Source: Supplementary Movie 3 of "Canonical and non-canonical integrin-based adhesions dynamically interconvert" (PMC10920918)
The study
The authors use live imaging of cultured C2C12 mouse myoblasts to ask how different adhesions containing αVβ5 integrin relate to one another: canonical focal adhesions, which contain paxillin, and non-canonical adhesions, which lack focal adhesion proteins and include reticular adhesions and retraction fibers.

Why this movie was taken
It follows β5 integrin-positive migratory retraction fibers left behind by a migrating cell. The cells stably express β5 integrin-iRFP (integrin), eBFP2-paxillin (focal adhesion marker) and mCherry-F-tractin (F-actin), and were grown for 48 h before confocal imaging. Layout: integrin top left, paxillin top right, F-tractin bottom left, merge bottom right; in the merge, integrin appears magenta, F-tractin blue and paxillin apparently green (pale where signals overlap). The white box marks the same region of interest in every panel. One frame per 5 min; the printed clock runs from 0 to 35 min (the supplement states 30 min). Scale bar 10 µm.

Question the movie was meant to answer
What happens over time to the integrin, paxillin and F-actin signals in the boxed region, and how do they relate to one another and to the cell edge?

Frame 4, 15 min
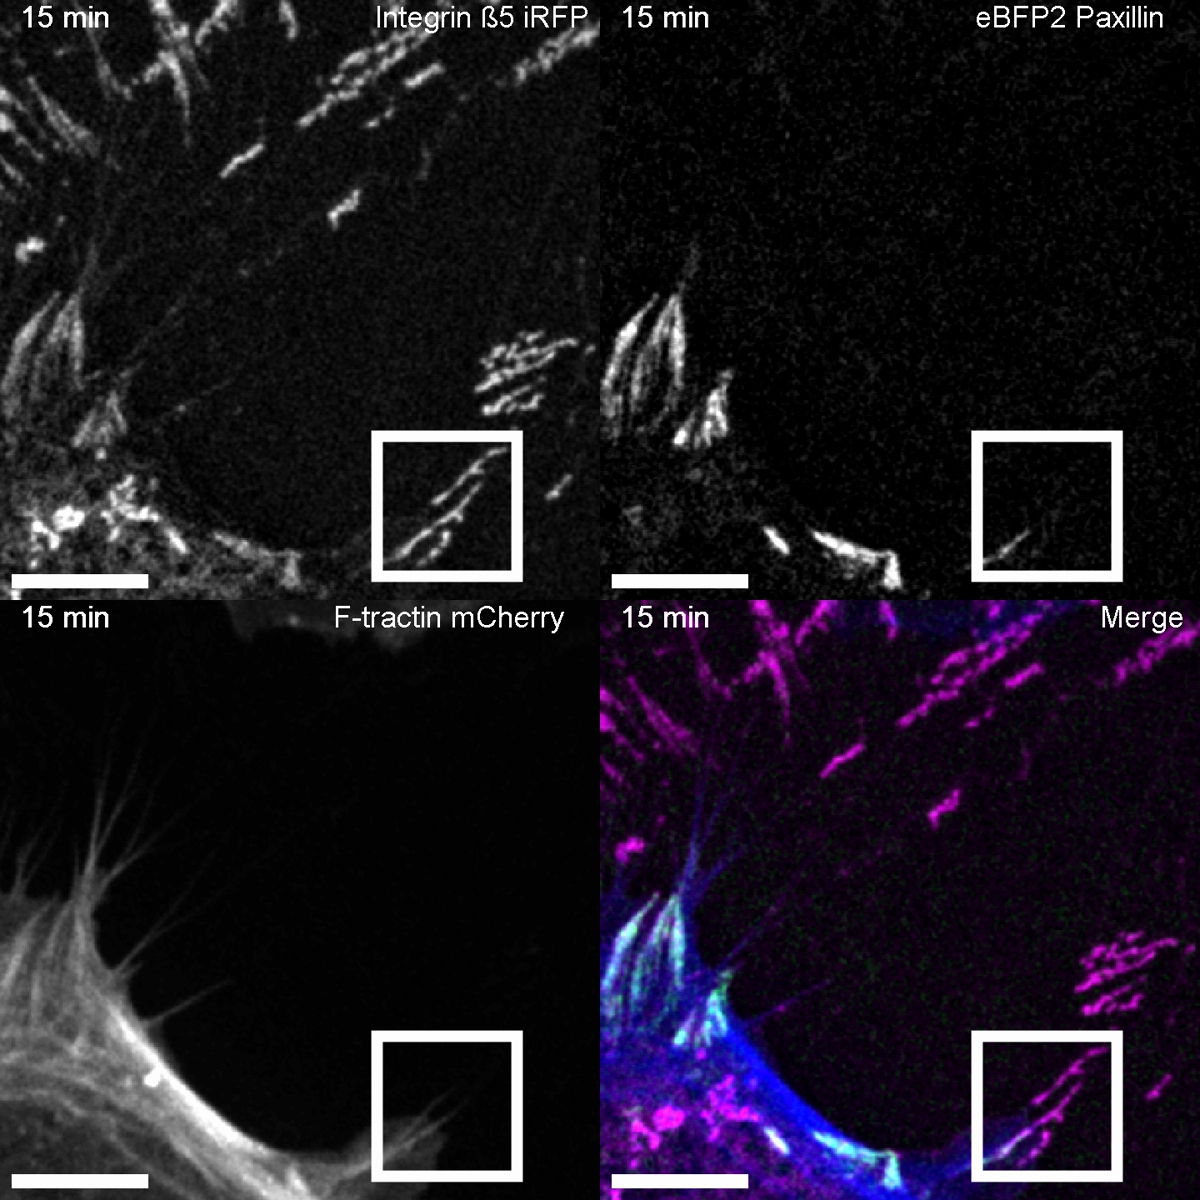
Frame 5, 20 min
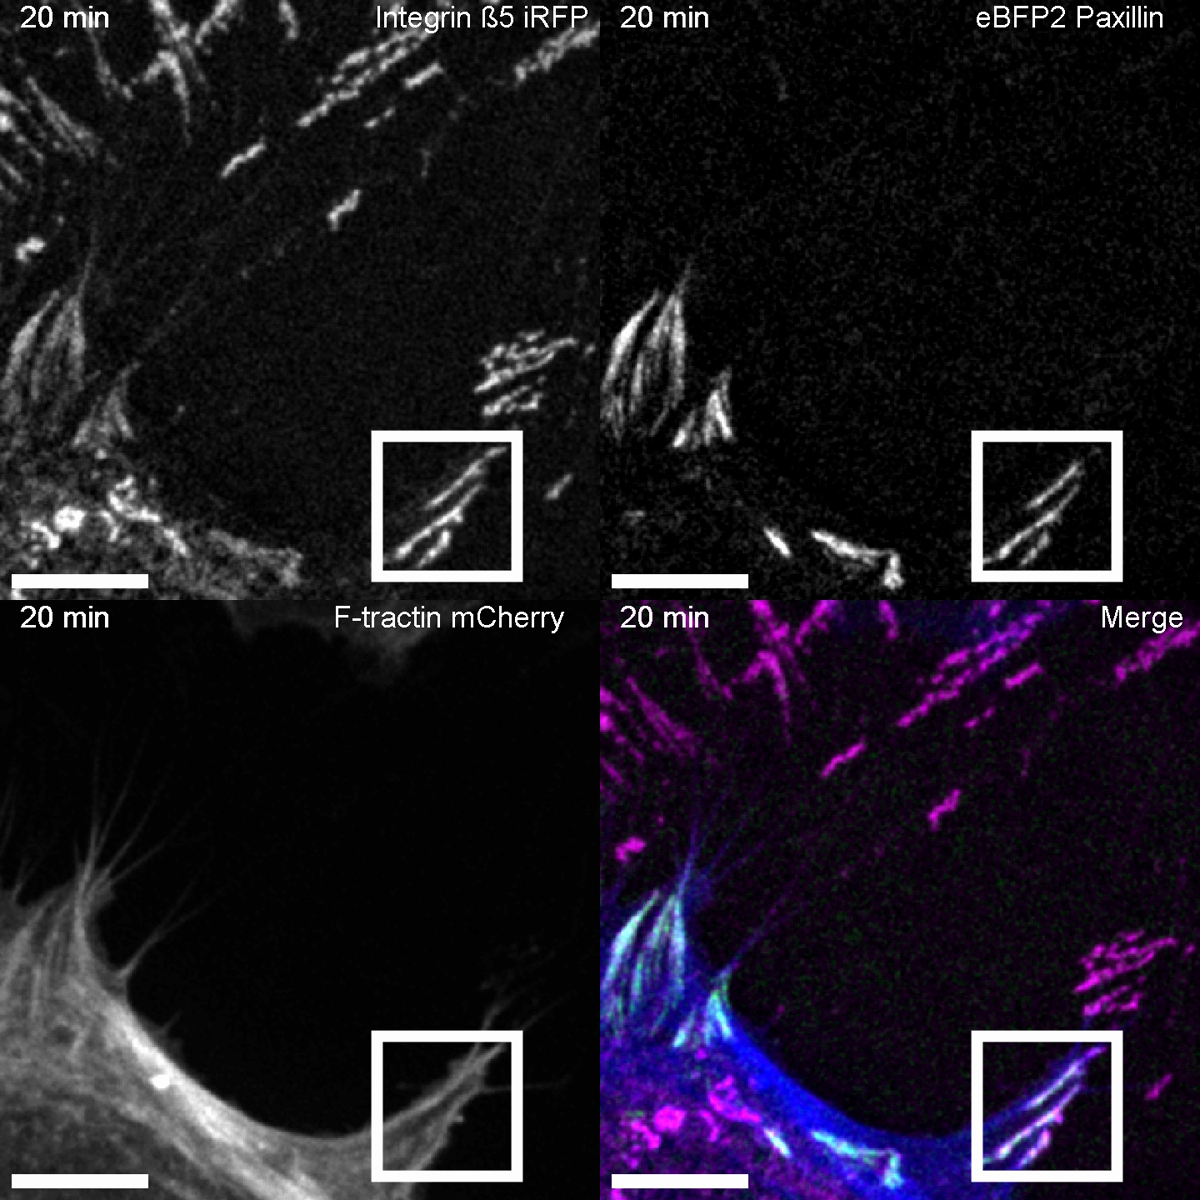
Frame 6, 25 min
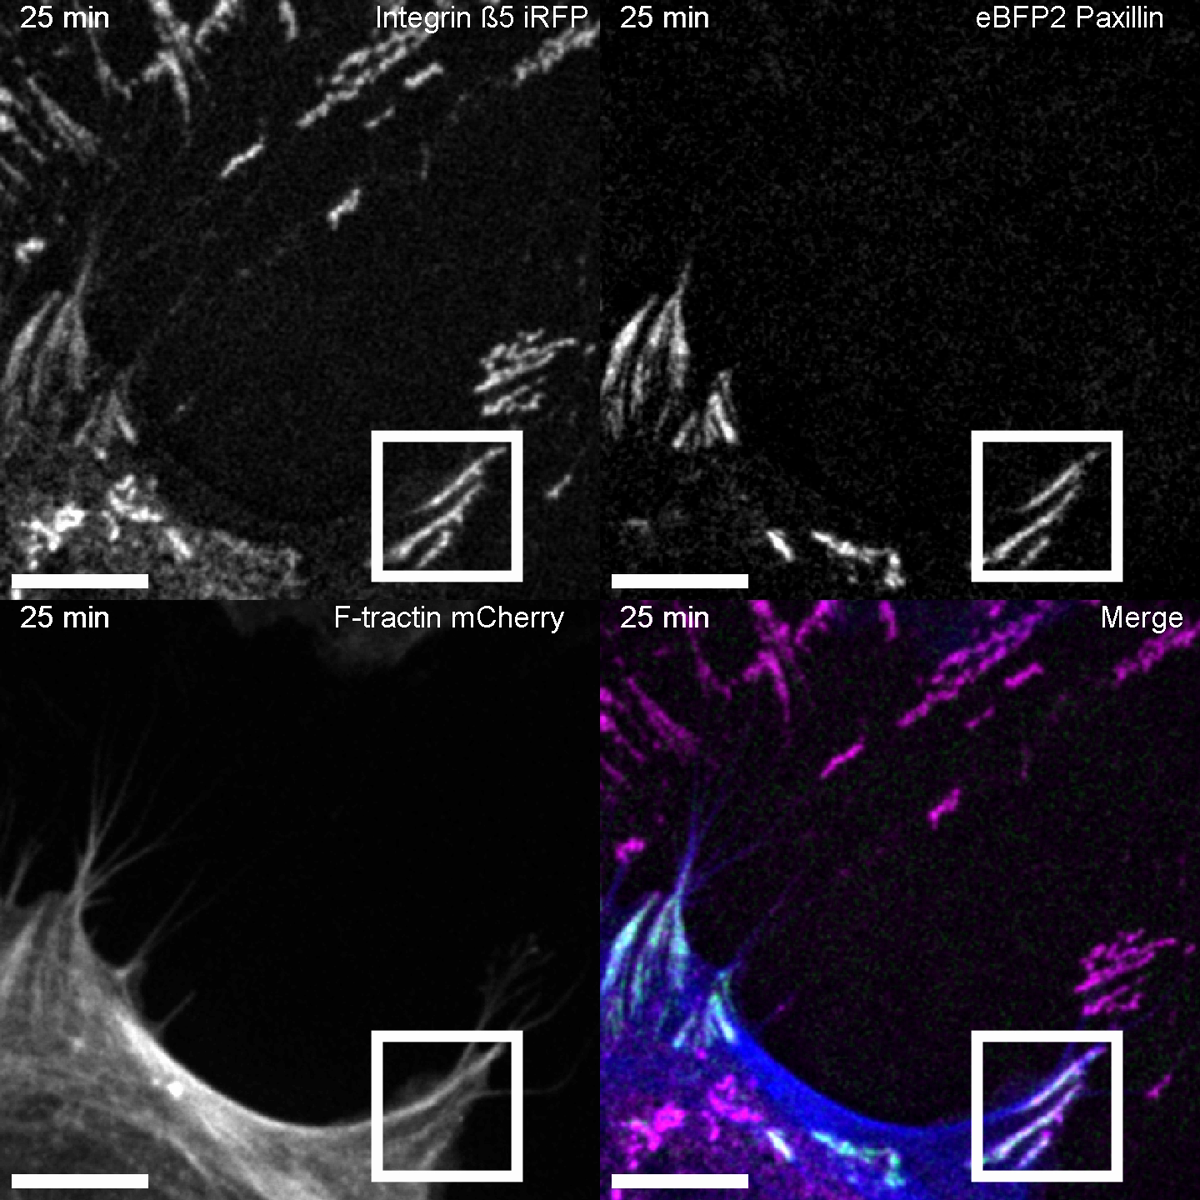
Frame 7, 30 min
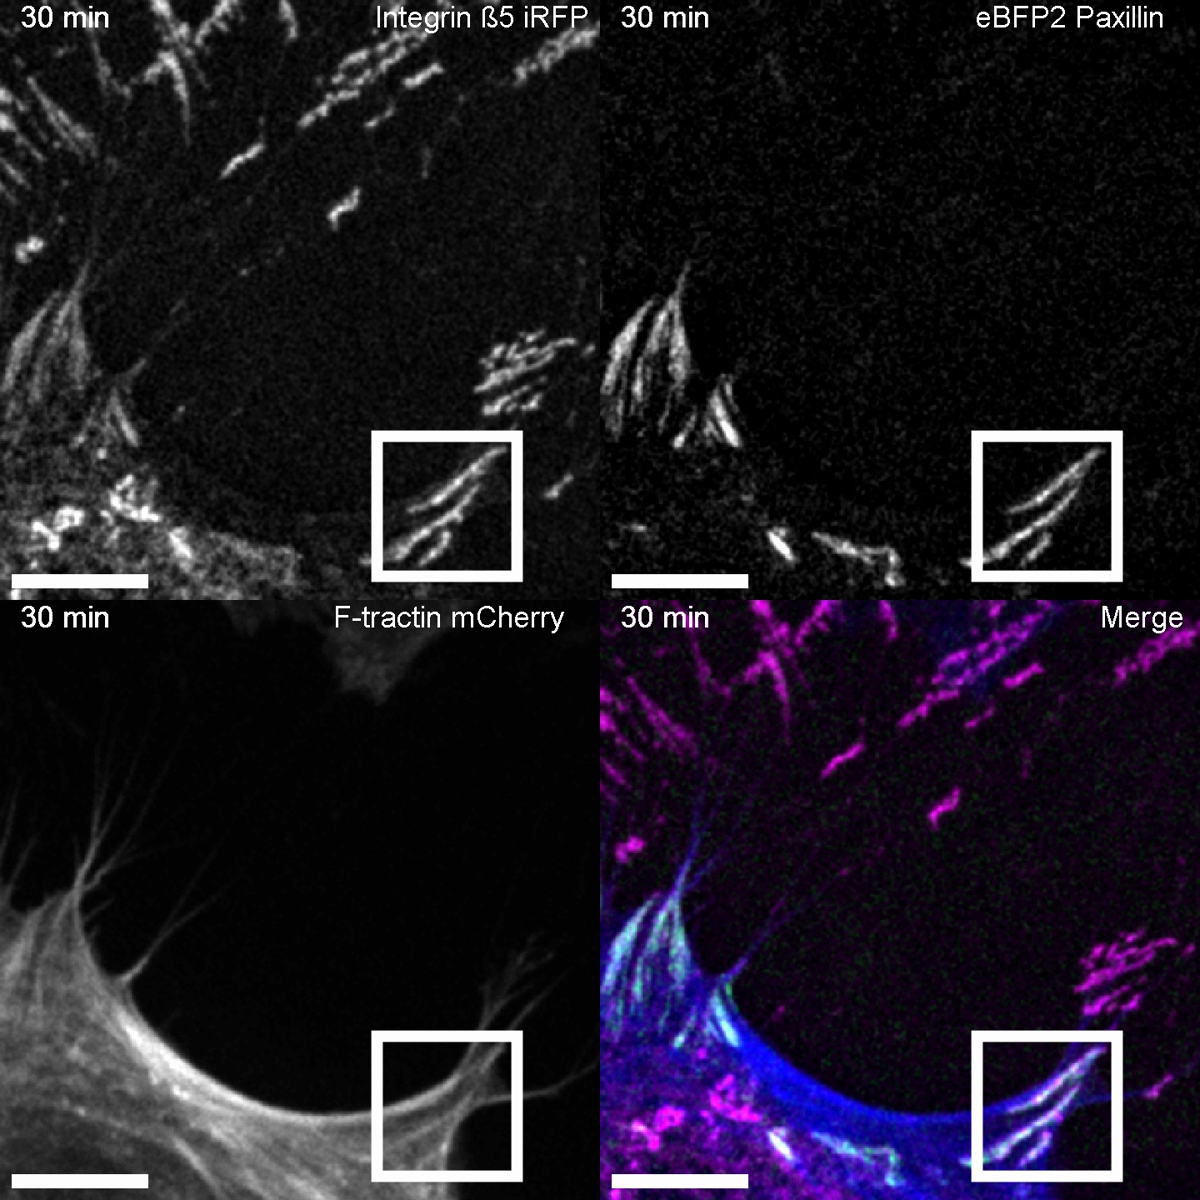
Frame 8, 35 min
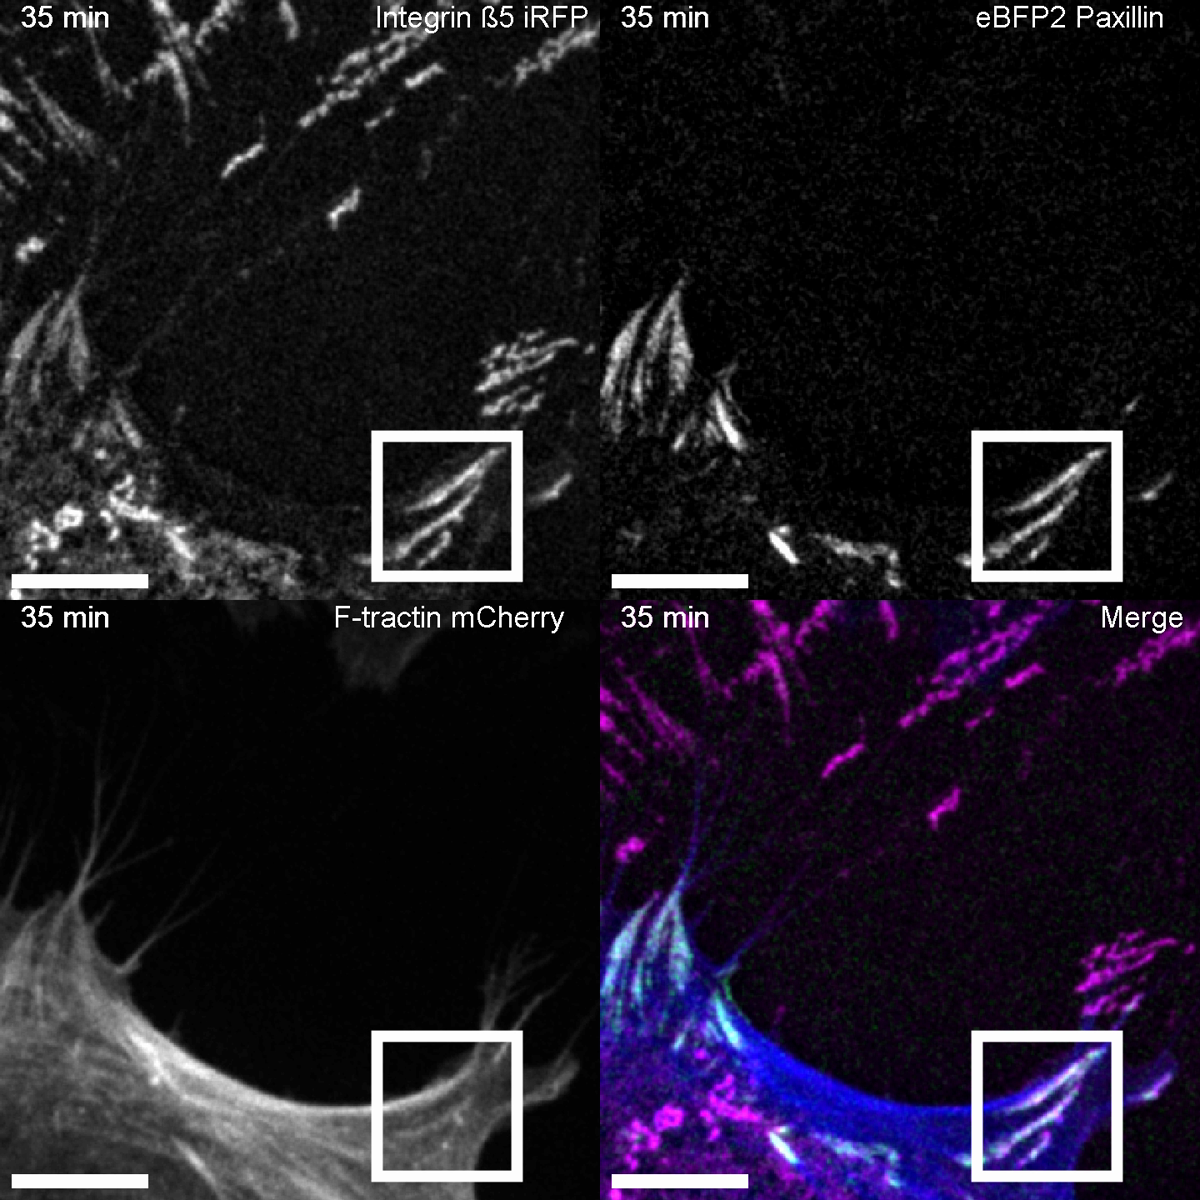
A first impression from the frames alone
Most of an adjacent integrin cluster resists conversion despite contact with actin strands. Seen: fine F-tractin strands lie over the cluster from about 20 min, yet it stays paxillin-negative until one compact spot appears at its near edge at 35 min, on a strand that had thickened. The boxed lines and the small streak convert. Inference: integrin deposits differ in competence, or conversion needs a threshold of actin or tension. The cluster's short parallel pieces seem less well aligned with the incoming strands than the boxed lines are, so pulling direction could matter. The deposits could also differ in age, clathrin content or cell of origin.

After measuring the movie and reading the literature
Thinly touched integrin patch stays mostly unconverted
In one movie, a patch of old integrin touched only by thin, faint actin strands gains focal-adhesion protein at a single spot, while nine neighbouring pieces reached by dense cell actin all convert; why the patch lags is untested.

Two tests the idea most needs come first. A test of whether dense actin is enough came out against it: under the original cell, 15 of 24 integrin pieces began without paxillin and 0 of 15 gained it, though actin there was dense throughout. And the decisive test, the cluster fully overrun, cannot be run, because the movie ends.

The observation itself holds, for one cluster in one movie. When a myoblast respreads over integrin left behind, 8 of 8 boxed pieces and the small streak gain paxillin. None of 11 pieces of the neighbouring cluster does by piece mean. The exception is one spot on its near edge at 35 min, with peak 121 against a pre-contact maximum of 34, where a strand has brightened. Strands lie faintly over about half the cluster by then. Drift is negligible.

'Resists' is more than the pixels show. Every cluster piece stays at a mean F-tractin of 25 or less, whereas all 9 converted outside pieces exceeded 50. At equally weak actin, 30-50, the boxed lines at first contact were also mostly negative: 0% of pixels at 10 min and 3-22% at 15 min, against 0% in the cluster at 20-30 min and 14-20% at 35 min. The streak, with only a thin strand over it, stayed nearly negative and converted when a broad actin sheet arrived. Six far pieces touched weakly by another cell also stayed negative. For deposits outside the cell, the simplest account is that the edge has not yet covered the cluster.

Other measurements lean the other way. The left strand crossed the cluster for 15 min at maxima of 35-51 without paxillin; boxed pixels at 40-50 were 51-67% positive at 20-25 min. The right, converted crossing is better aligned (about 14° off against 32-43°), but that is one against one. With the unconverted interior pieces, this keeps differences in competence alive at about 0.2. Cause, tension, age and composition are untested; F-tractin brightness measures none of them, and one plane cannot show attachment.

The other three movies lack actin. The paper ties conversion to respreading across the scaffold; Fig. 6b shows the cluster without comment, and Supplementary Fig. 11c-d also leaves some fibres unconverted without comment. Filopodial β3 adhesions are known to need lamellipodial activity to mature. What remains new is a small comparison on old αVβ5 deposits.

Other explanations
1. Intrinsic difference in competence (identity, clathrin or adaptor content, age, cell of origin): about 0.2, raised. For: 0 of 15 paxillin-negative pieces under the cell convert despite dense actin, so some deposits do stay unconverted; left crossing unconverted for 15 min. Against: those pieces lie in the cell interior, not at an advancing edge, and may be a different class (reticular adhesions); one spot of the cluster converts; the cluster never meets the actin at which the 9 outside pieces converted. No label tests it.
2. Pulling direction: about 0.12. For: unconverted left crossing 32-43° off, converted right 13-15° off, boxed lines about 10°, streak about 6°. Against: one crossing against one; some left-side blocks within about 15° stay negative.
3. Strand not coupled to the deposit (above it, or outside its membrane): about 0.3, compatible with the main explanation; untestable in one confocal plane.
4. Detection limit of weak, noisy eBFP2-paxillin: about 0.15 as contributor; a conversion as strong as box or streak would be seen.
5. Drift, bleaching, splicing: rejected.
These overlap, so probabilities do not sum to 1.

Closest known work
PMC4167701 (opened, passages) is nearest: filopodia β3-integrin adhesions in rat fibroblasts mature only when the nearby lamellipodium cycles, elongate when overrun by it, and grow less with the MLCK inhibitor ML-7; its introduction cites paxillin recruitment coinciding with lamellipodium advance. Same: thin-protrusion contact alone is poor at maturation. Different: β3, newly formed adhesions. What is left as new: a side-by-side of old αVβ5 deposits under weak and dense actin, in one movie.
PMC10920918 (source, opened): same conversion; no comparison with unconverted deposits.
PMC9234671 (abstract only): β5 binds clathrin adaptors ARH and Numb more strongly than talin; bears on competence.
PMC7614879 (abstract only): retraction fibres guide respreading after mitosis; no paxillin conversion seen in the abstract.

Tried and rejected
A general actin threshold: rejected by 0 of 15 paxillin-negative pieces under the original cell at dense actin. My first block analysis gave 'positive' box blocks at 0-5 min from the white frame; frame masked and repeated. Per-block orientation was too noisy. Faint F-tractin on deposits before contact (about 3.5 against 2.3) is the same in cluster, streak and far deposits, so remnant membrane or bleed-through does not single out the cluster. Piece means hide the cluster spot, so pixel and piece counts are both given. The far pieces are touched by another cell, whose paxillin expression I could not verify.

